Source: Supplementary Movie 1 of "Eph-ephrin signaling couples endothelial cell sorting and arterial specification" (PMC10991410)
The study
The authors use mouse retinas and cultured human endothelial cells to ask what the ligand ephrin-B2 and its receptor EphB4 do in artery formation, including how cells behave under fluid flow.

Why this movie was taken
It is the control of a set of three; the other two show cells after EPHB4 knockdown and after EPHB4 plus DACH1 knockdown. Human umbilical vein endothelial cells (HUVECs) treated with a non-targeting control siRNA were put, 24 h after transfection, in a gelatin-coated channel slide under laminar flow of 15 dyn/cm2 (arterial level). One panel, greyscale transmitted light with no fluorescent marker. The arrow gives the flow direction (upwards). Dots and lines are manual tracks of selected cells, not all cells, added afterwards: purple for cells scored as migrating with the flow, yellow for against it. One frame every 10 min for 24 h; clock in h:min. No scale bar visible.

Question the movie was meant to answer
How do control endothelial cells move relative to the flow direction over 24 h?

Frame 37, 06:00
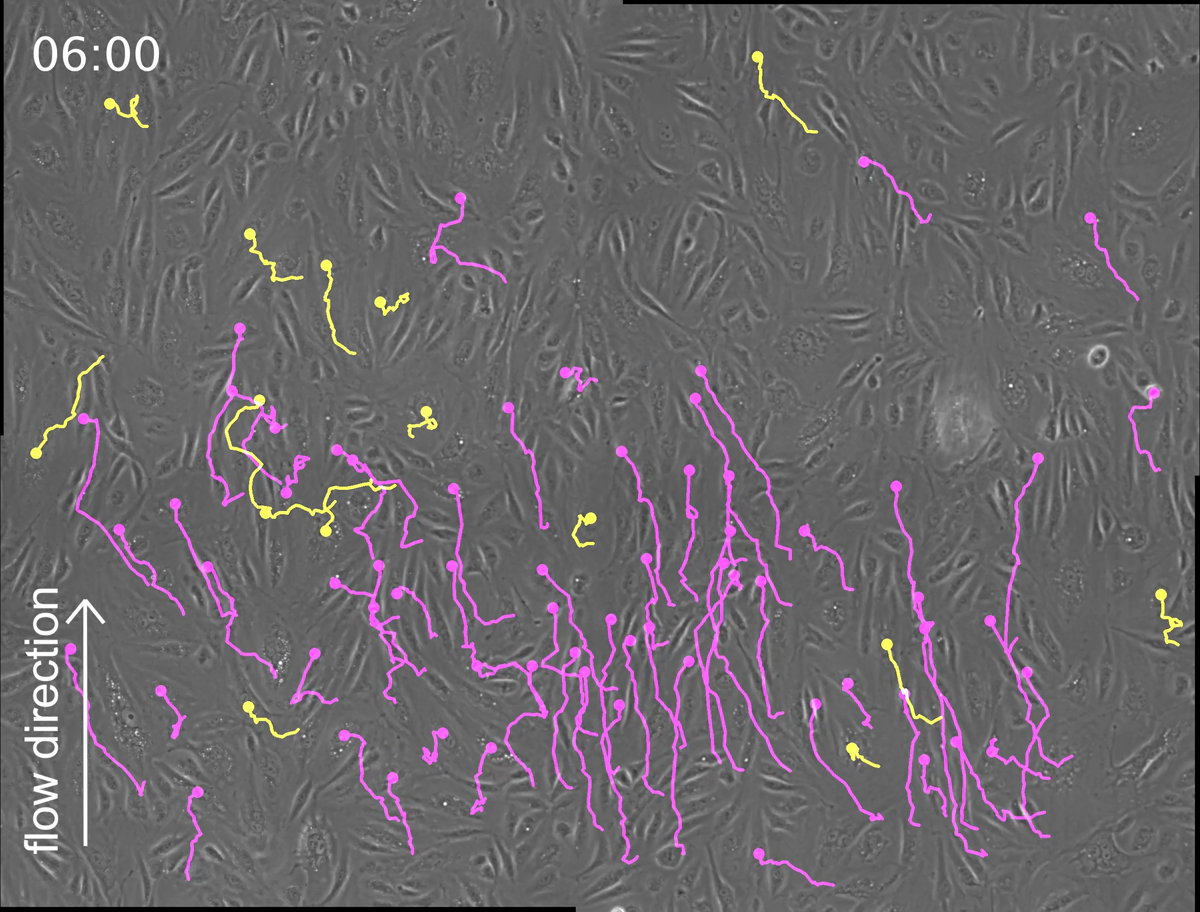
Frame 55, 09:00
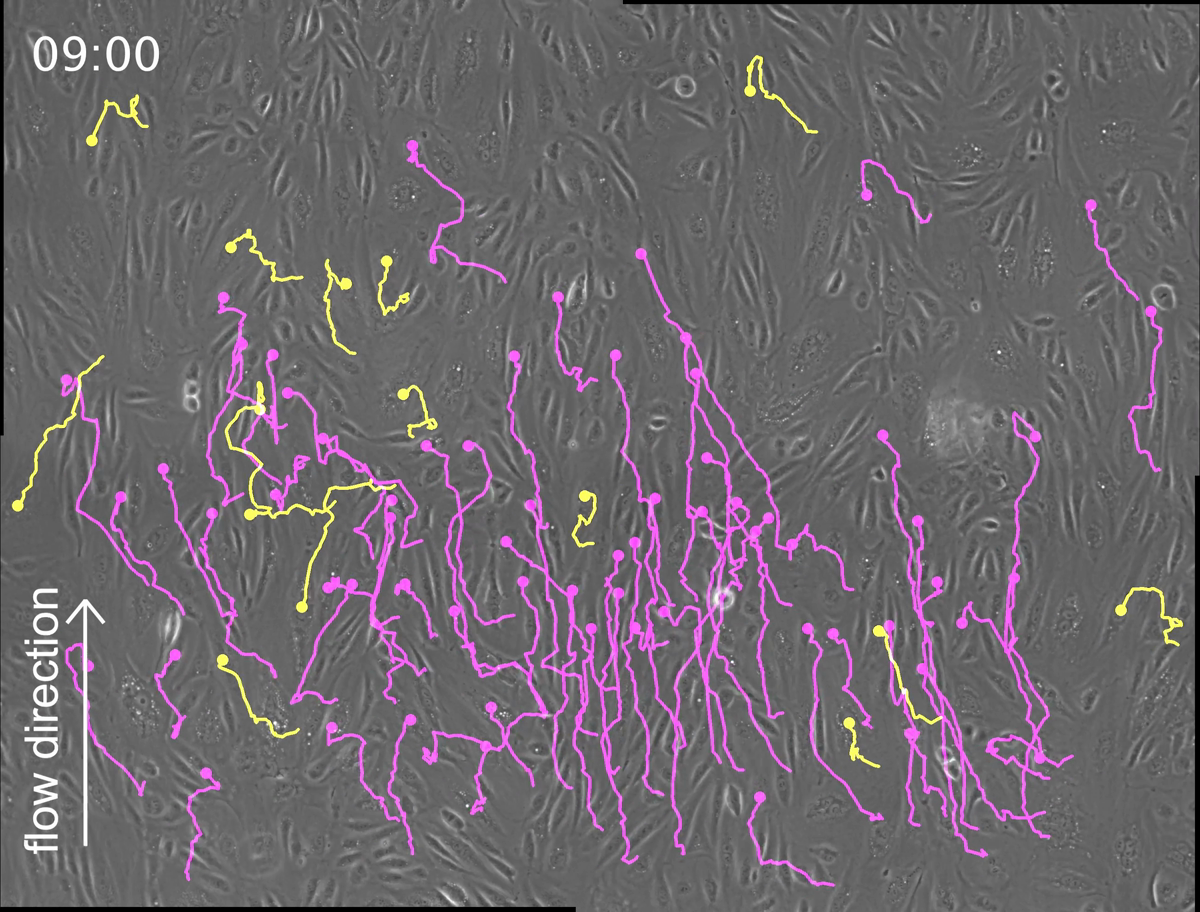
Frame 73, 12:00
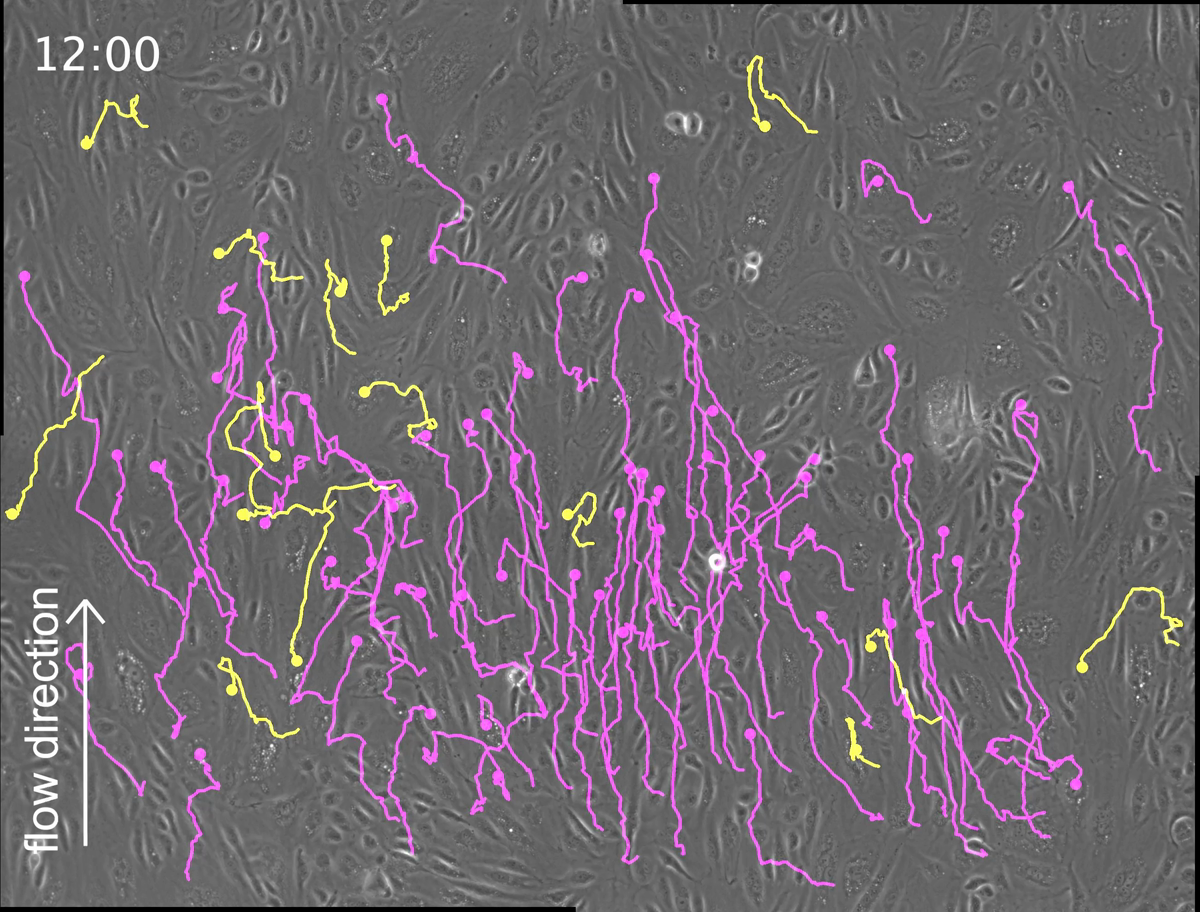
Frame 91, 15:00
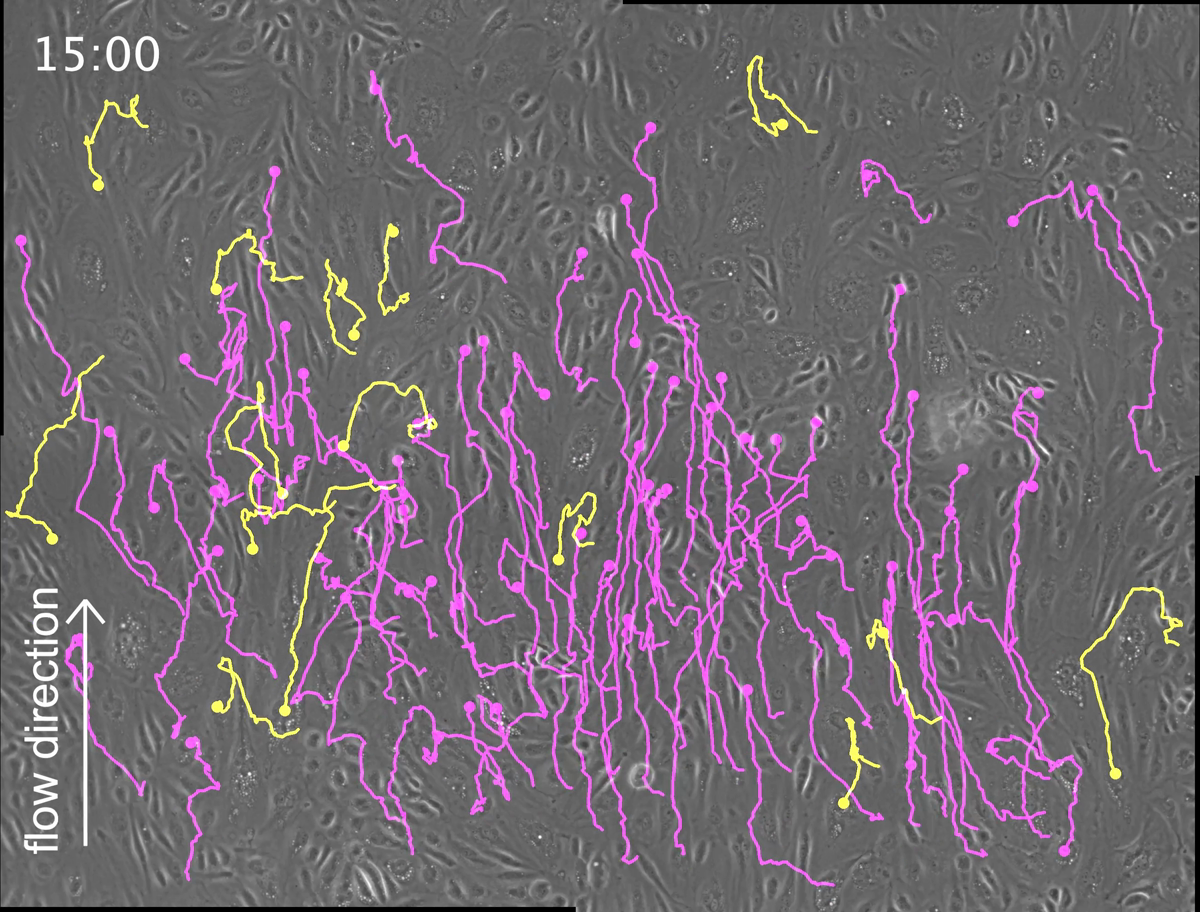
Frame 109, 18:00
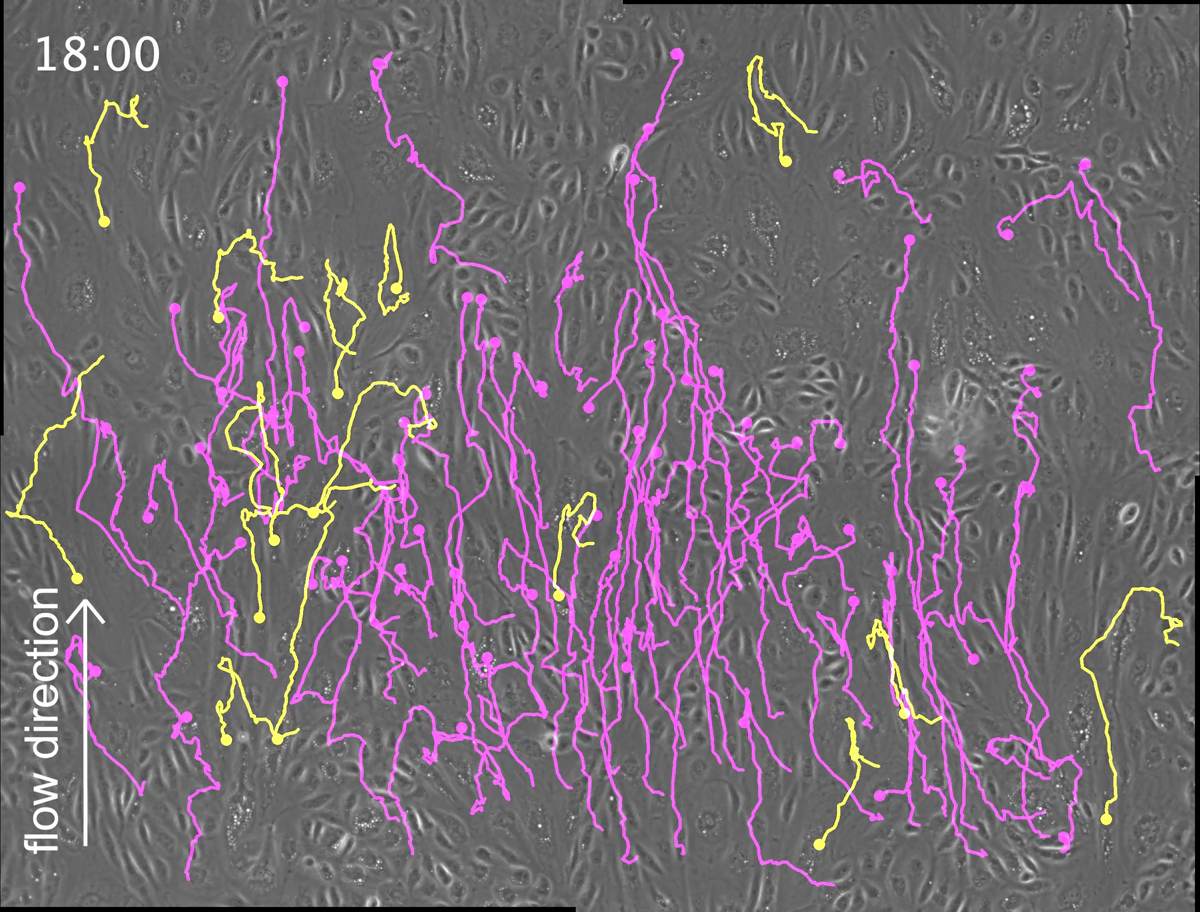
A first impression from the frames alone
Successive against-flow cells converge on one narrow upstream lane, hours apart. Seen: one against-flow cell moves sideways, turns upstream around 05:20-06:00 and leaves a long straight path. A second makes a wide arc and by about 16:20-18:00 enters nearly the same strip. A third, from farther downstream, crosses almost the same point some 5-6 h after the second, and a fourth is bending toward it by 24:00. The notes describe a possible file only for downstream cells. Inference: upstream crawlers may follow a trail (deposited matrix, aligned substrate or a low-resistance gap between downstream streams) or a local flow disturbance. The long intervals argue against direct junctional pulling between these cells and favour a persistent local cue. Few cells are involved, and tracks were selected.

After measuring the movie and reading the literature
Upstream-crawling vessel cells share one moving stream
Three of 15 tracked vessel-lining cells that ended up crawling against the flow pass through almost the same spot hours apart, and at least three untracked cells in that strip also move against the flow, so a shared local stream fits better than lone cells following a trail.

What is missing comes first. Every cell in the strip was not tracked, paths were not compared with randomised ones, and matrix, coating and local flow were not imaged. Overlap beyond chance and the cause are therefore untested.

Control HUVECs under arterial flow mostly crawl downstream, and a minority turn back. The first reader saw successive turners use one strip hours apart and suggested a trail.

The paths are as described. Three of 15 yellow cells come to almost the same point. A turns upstream there at about 04:10-06:30, B arrives at 17:10, and C at 24:00. B's path lies on average 14 px from A's and 11 px from C's. A fourth is only approaching, and two more run upstream about 45 px to the left, so this is a band.

The reading changes because the strip is not empty between them. Three untracked cells were seen moving upstream in it. One, measured from f70 to f103, follows A's path in the 13 h gap before B. Averaged over f60-145, unlabelled texture moves upstream in 29 of 31 lane rows, and downstream in 27 of 29 rows to the left and 26 of 26 to the right. A local upstream stream, sampled sparsely by manual tracking, explains this without a substrate memory. One measured cell does not prove the stream unbroken for 13 h, and a contributing trail is not excluded.

Evidence against should be weighed. Patch correlation agrees poorly with manual dots and has the wrong mean sign at upstream dots in all three movies, so single patches are not trusted. Some dot-free windows near the lane move downstream, as do purple cells 25 px to its right. The lane line was drawn after viewing the maps.

Across movies, texture in line with upstream cells is shifted upstream, and texture beside them is not, in the control and siEPHB4 but not the double knockdown: 2 of 3. Upstream windows late are 15%, 57% and 20%, with one slide each; this agrees in direction with the paper's scored tracks. Path re-use was not tested in the other movies. Onset along the lane suggests that a downstream segment joined hours later, but several rows do not fit.

The paper's Fig. 8d shows the paths, but in the passages read it scores turning cell by cell; Supplementary Fig. 9b removes position. PMC9120158 already describes antiparallel HUVEC streams on grooves and states that flow gives the same pattern. What is left as new is a lane forming and lengthening inside a net-downstream sheet, in one slide. The next test is to track every cell and ask whether turning follows the upstream neighbour's turn.

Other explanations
1. Matrix trail or aligned substrate (15-20%, may also contribute). For: fixed place to 24:00; offsets of 11-14 px. Against: the strip holds other upstream cells between A and B, so a memory of hours is not required; in y220-360 upstream motion begins about f76-86, before a tracked cell had run upstream there, but untracked cells could have. No stain; not excluded.
2. Local flow disturbance or coating defect (about 8%). For: fixed place. Against: upstream patches occur elsewhere in this field, near x1050-1100. No beads.
3. Chance or track selection (about 10%). For: 3 of 15 tracks, selected and coloured by outcome, lane line drawn after viewing, null not run. Against: unlabelled cells in the strip also go upstream.
4. Low-resistance gap between downstream flanks: cannot be separated from a stream here.
5. Direct pulling between A, B and C: unlikely at 5-14 h lags. The first reader's argument from long intervals does not exclude relay through untracked neighbours; relay itself is untested.

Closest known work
Nearest, opened in passages: PMC9120158. HUVEC monolayers on microgrooves form antiparallel streams 100-150 µm wide, with corridor positions roughly constant over 24 h, needing junctions, with no stable leader-follower system. A velocity map of HUVECs on a flat surface under 2 Pa for 24 h is captioned, and the text says directional flow gives the same pattern. The full flow passage and figure were not seen (a check found no match). Left as new: an upstream lane appearing and lengthening within a net-downstream control sheet at 1.5 Pa, in one slide.
PMC9160721 (opened in passages): agent model of endothelial cells with mixed polarity with/against flow; theory.
PMC8257581 (opened in passages): cells leave long-lived footprints that guide paths on micropatterns; supports the trail rival in principle.
PMC13731646 (abstract opening only): shear gradients enhance coordinated motion and migration against flow.

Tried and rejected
Early dot trackers were captured by line crossings; replaced by erosion-based detection with hand-set anchors for six cells. A smooth reversal wave was not seen. The two-block onset is itself partial: y556-604 and y676-748 begin f34-47 and y220-436 f72-86, but y460-532 gives f22-23, y628-652 f10, y796-844 f1-11, y124 f85, y148-196 f98-102 and y772 f56. Drift check failed. Along-flow correlation of averaged maps dropped as main evidence, since one moving cell can produce it. Claim of a continuous stream narrowed: one measured cell in a 13 h gap. Pixel size not recovered.

